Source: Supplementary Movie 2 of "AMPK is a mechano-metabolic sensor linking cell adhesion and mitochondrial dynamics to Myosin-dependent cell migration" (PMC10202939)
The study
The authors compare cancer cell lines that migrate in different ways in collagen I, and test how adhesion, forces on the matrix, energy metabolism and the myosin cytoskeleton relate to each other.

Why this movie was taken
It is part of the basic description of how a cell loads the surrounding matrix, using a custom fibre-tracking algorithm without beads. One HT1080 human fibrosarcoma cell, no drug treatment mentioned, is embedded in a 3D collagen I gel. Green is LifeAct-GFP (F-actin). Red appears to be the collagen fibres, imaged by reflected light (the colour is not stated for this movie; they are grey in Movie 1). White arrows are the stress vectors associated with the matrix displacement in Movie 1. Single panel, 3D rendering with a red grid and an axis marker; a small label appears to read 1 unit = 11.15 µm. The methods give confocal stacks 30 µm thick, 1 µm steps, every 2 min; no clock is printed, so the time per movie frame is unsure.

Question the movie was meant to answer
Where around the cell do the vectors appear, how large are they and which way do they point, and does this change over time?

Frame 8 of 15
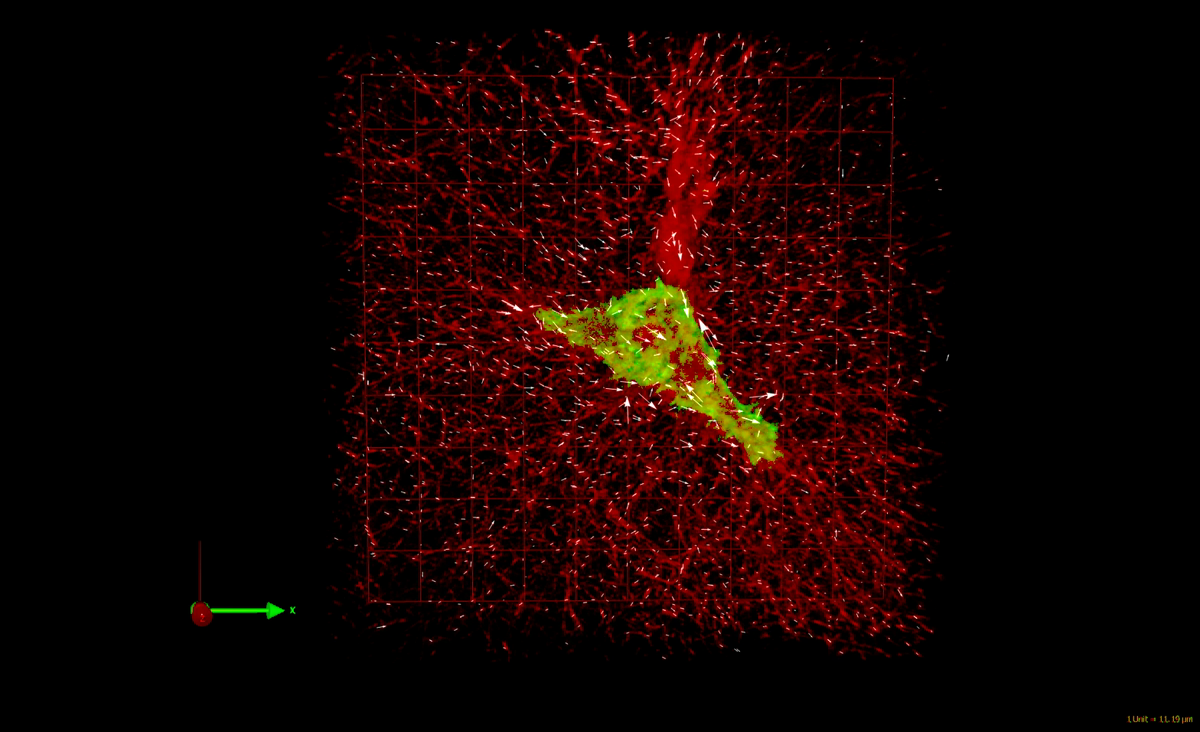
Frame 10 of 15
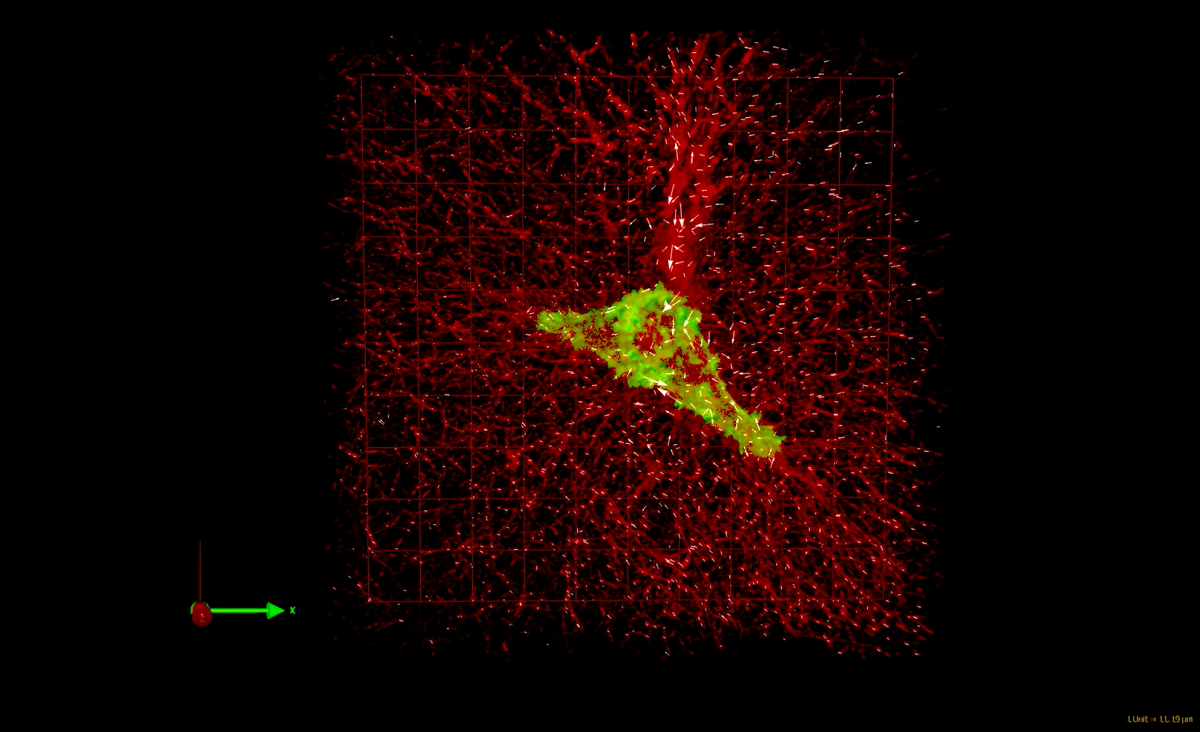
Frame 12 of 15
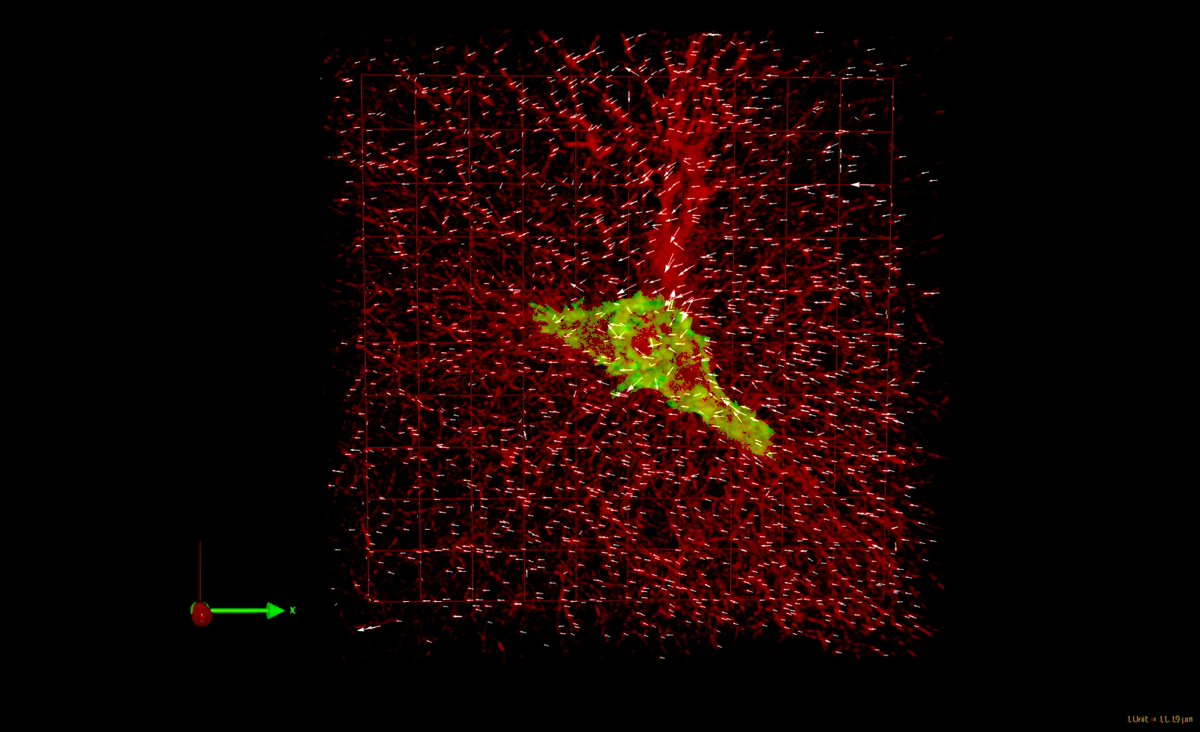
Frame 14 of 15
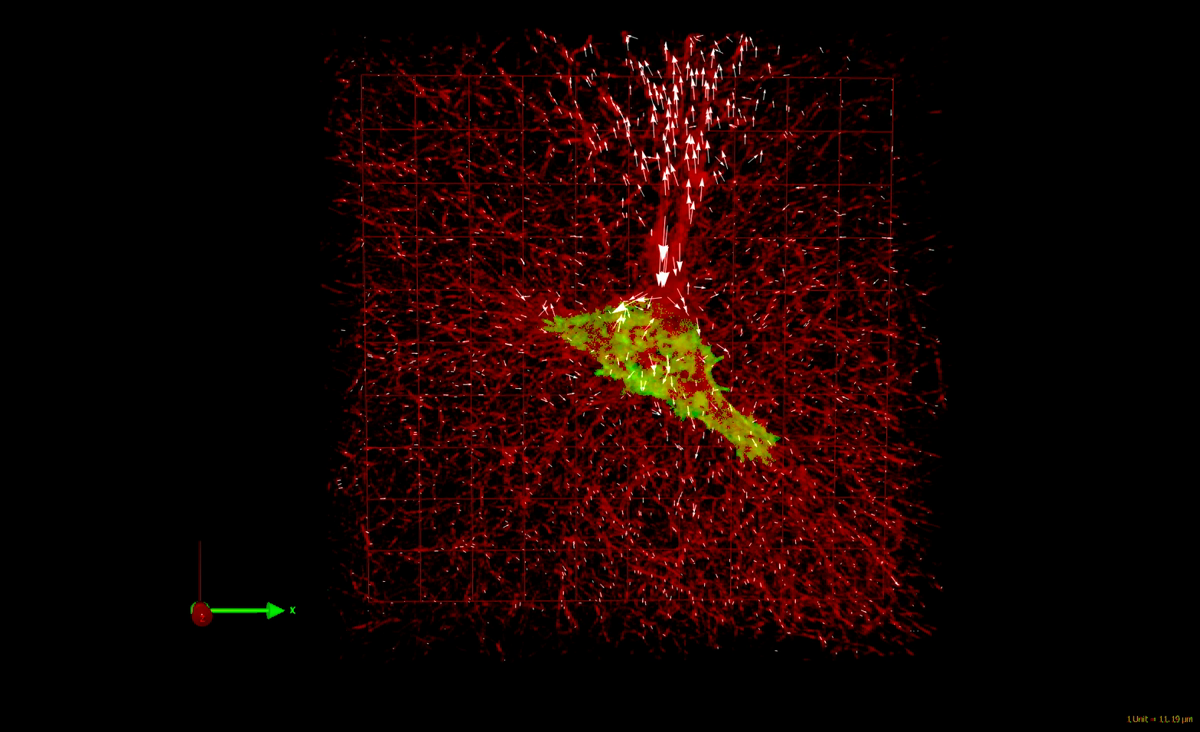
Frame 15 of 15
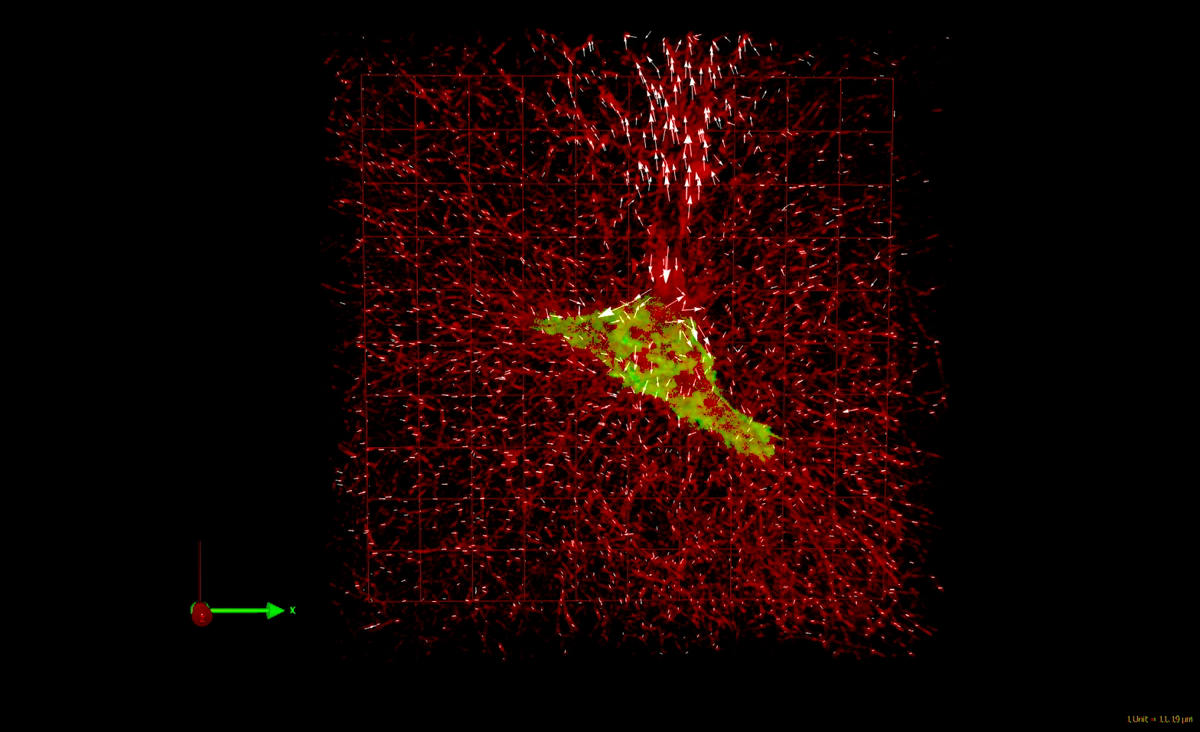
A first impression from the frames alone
The aligned collagen band yields along its length: far half moves outward, near half moves or points toward the cell, middle thins. Frames: opposed vectors start in frame 13 and are strong in frames 14-15. The far fibres move outward by about 4 µm in total, and little more than one strand is left across the middle. The cell backs off by about 2 µm and then steadies. Established: an inward pull on an intact bundle should draw the far fibres inward as well. Inference: a tensioned bundle lost load through fibre sliding, uncrosslinking, tearing or proteolysis, which would mean the cell's own traction had overloaded or weakened its track. Active pull from a cell outside the field is the main alternative. The outward vectors stay within the band's fan and reach the field edge, so both remain open.

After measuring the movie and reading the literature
Collagen strand beside a cell springs outward
In one recorded event beside one cancer cell, a thick collagen strand thinned next to the cell and its far part shifted outward by about 4 micrometres within ten minutes, most likely because tension was released; what gave way is unknown.

This is one event beside one HT1080 cell, seen in three renderings of the same recording. Its cause was not tested.

The far part of the strand does move outward. Movie 1 carries a 5-min clock, and Movie 2 frames 14-15 are its 75 and 80 min images. Relative to its flanks in Movie 3, the far strand moves 18.5 px, then 9, then 2. In Movie 1, after drift correction, it moves 11-13 and then 8-9 px, about 4 um in total. The frame-13 start is not supported: the strand moved 0-2 px in that step.

The strand also thins beside the cell, by about 40% in excess reflection over 70 min and nearly half again in the last 10, with the far rows unchanged. A dark gap is visible at the end.

The third part, near-half motion toward the cell, is not confirmed. The arrows point that way, but direct tracking gives alternating signs with competing peaks, and similar jumps in quiet steps. I withdraw the opposite motion seen in a check.

The pattern fits release of tension better than an outside pull. Outward motion is largest nearest the cell, then flat or slightly falling to the field edge, and fades sideways. It nearly stops within 10 min. However, no release appears on the cell's other sides, and a neighbour is not ruled out: other cell-like bodies appear in the HT1080 field of Fig. 1h, despite the stated seeding rule. Depth colour makes tilting out of view unlikely as sole cause.

What gave way is open. The parting lies outside the LifeAct outline, but the near stub is as smooth as the cell body and unlike the fibrous strand. The LifeAct edge also withdraws. An actin-poor tail or its adhesion letting go is therefore more likely than torn collagen. The idea that traction overloaded the track is not established, and proteolysis and sliding cannot be told apart.

The paper's Fig. 1 and Supplementary Fig. 1 and the passages read do not report it; Supplementary Fig. 1d shows the strand intact. The nearest opened work, PMC6414652, describes matrix recoil after adhesion failure. What remains new is one example with a recoil profile, and a caution that frame-to-frame 'stress' arrows can mark unloading (inference). A membrane label, faster sampling, a wider field and more cells would decide it.

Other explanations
1. Tail or adhesion release (part of the best explanation, about 52% overall). For: stub texture like cell body, edge withdrawal, published precedent. Against: parting lies outside the LifeAct outline and fine strands taper across it.
2. Failure inside the collagen strand (about 28% overall). For: slow thinning, tapering strands. Against: stub texture, near-piece motion untracked. Sliding, tearing and proteolysis not separable.
3. Pull by a cell outside the field (about 13%). For: motion reaches the edge; other cell-like bodies appear in the paper's HT1080 field in Fig. 1h, so the Methods statement of one cell per 250x250x50 um may not hold everywhere. Against: motion does not grow toward the edge and nearly stops within 10 min.
4. Tilt or loss from the imaged depth (about 5%). For: cell hue changes 125 -> 53, so cell and strand shift in relative depth. Against: mid and far strand keep their hue at high coherence.
5. Drift, rendering or tracking artefact for the far motion (about 2%). Against: background drift 0-1 px in Movie 1 and 1-2 px in Movie 3 at these steps, grid-free Movie 3 agrees.

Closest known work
PMC6414652 (opened in passages), nearest: cells stretch fibres, trailing-edge adhesion failure gives sudden matrix recoil and a rapid jump; synthetic fibres, plus 3T3 in collagen gel, HT1080 in the screen. Same: prolonged loading, then sudden recoil at a retreating cell edge. Differs: no rapid cell jump measured here, pre-thinned strand. Left as new: little, one HT1080 example in bead-free collagen, with its recoil profile.
PMC5635002 (opened in passages): collagen bundles between cancer cells deform irreversibly by sliding and merging; no parting in passages read.
PMC4909212 (opened in passages): reflectance traction microscopy, release by cytochalasin D, deformation up to about 2 um.
PMC3316584, PMC6863396, PMC9395190: not opened, leads only.

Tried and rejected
Opposite motion of adjacent segments, first read as proof of a break inside the strand, was retested with peak ambiguity and failed; withdrawn. Unloading on the other sides of the cell: none found. Global scale match of Movies 3 and 1: correlation about 0.2, not used. Cell-body tracking in Movie 3: correlation 0.2-0.65, not used. LifeAct area fall of 39% may be bleaching with a display threshold. Arrow angles judged by eye. Finer gap profile was noisy near grid lines.

